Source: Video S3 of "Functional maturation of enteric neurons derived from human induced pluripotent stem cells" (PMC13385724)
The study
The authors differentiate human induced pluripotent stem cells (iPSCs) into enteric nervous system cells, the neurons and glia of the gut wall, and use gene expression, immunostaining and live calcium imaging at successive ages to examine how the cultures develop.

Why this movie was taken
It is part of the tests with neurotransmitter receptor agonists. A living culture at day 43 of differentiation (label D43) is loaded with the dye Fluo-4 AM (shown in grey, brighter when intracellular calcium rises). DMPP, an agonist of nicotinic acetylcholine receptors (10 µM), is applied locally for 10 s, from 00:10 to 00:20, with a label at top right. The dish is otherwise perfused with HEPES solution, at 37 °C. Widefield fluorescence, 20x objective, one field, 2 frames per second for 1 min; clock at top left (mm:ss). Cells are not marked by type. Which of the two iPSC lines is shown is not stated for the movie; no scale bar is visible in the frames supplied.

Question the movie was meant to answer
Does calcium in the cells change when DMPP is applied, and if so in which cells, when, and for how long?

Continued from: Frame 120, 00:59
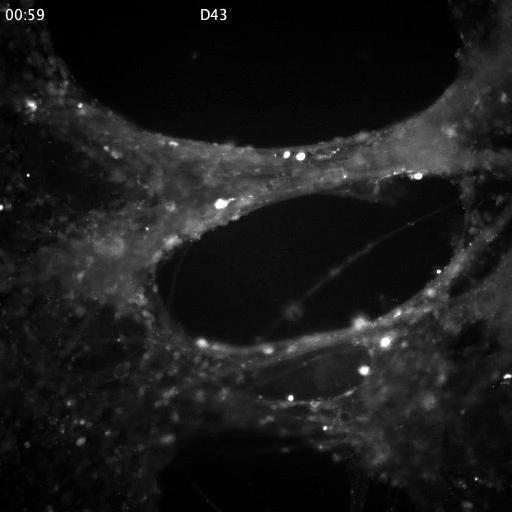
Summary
By day 43, these iPSC-derived enteric neurons and glia have formed thick cords and sheets around cell-free gaps, some crossed by thin processes that are probably neurites. DMPP opens nicotinic cation channels, depolarising neurons and admitting calcium, largely through voltage-gated channels.

Before the drug the culture was mostly quiet, with sharp spontaneous transients in one small cell at 00:02 and 00:07. Calcium began to rise at about 00:13, first in small cells at the lowest gap and in the broad junction of the upper cord. It then rose along the cords, lower rim and sheets, and levelled off by 00:18. The junction reached nearly 40% above baseline and many separate bodies 75 to 115%. Decline began near 00:22, was half complete at about 00:25, and at tissue level was over by about 00:30. One cell responded late, at about 00:21. Spontaneous events in single cells reappeared from 00:34.

The beaded neurite bowed when delivery began and again when it ended, probably from changing flow, and each time returned. A fine strand visible between 00:13 and 00:20 probably came into focus or was pulled taut by that displacement.

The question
Yes: calcium rises in many cells when DMPP is applied. The rise starts about 3 s after the label, plateaus at about 8 s, and lasts about 17 s at tissue level; the slowest cells need until about 00:35. The onset lag is probably mostly delivery: in the same study's day-43 high potassium recording, brightening also starts 2 to 3 s after the label. Movement is not the cause. The responding bodies stay in place, neither jolt by itself started a broad rise, and the study's ATP recording shows similar jolts without a field-wide rise.

Responders lie throughout the cords and sheets but cannot be typed. They are probably mostly neurons, since in mouse cultures enteric glia respond to DMPP only secondarily [PMC3801083], and most mouse cholinergic myenteric neurons respond to a similar pulse [PMC8365335]. Without a blocker or markers, receptor subtype, direct entry versus relay, and the fraction of cells responding remain open; out-of-focus light also smears the response over the cords.

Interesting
1. A dim cell in the sheet bordering the lowest gap rose by less than a tenth during DMPP, then more than doubled at about 00:21 and decayed over some 15 s. It may be a glial cell driven by ATP from neurons. I am confident of the timing, less so of the cell type. Purinergic blockers, and staining the field afterwards for glial and neuronal markers, would test it.

2. A small body on the rim near the central gap's narrow end kept brightening while its neighbours recovered, and levelled off about a third above its start. A fine process beside it was nearly straight until 00:16 and bowed after the 00:20 jolt. Sustained calcium in a stretched or injured cell is possible, as is a change of focus; confidence is moderate for the rise, low for the cause. A ratiometric dye and vehicle pulses would help.

3. A small cell below the lower rim fires on its own at 00:02, 00:07, 00:34, 00:35, 00:52 and 00:58, without recruiting neighbours. It is probably an intrinsically active neuron. Sodium channel block and nicotinic block would show whether the activity is intrinsic or synaptically driven.

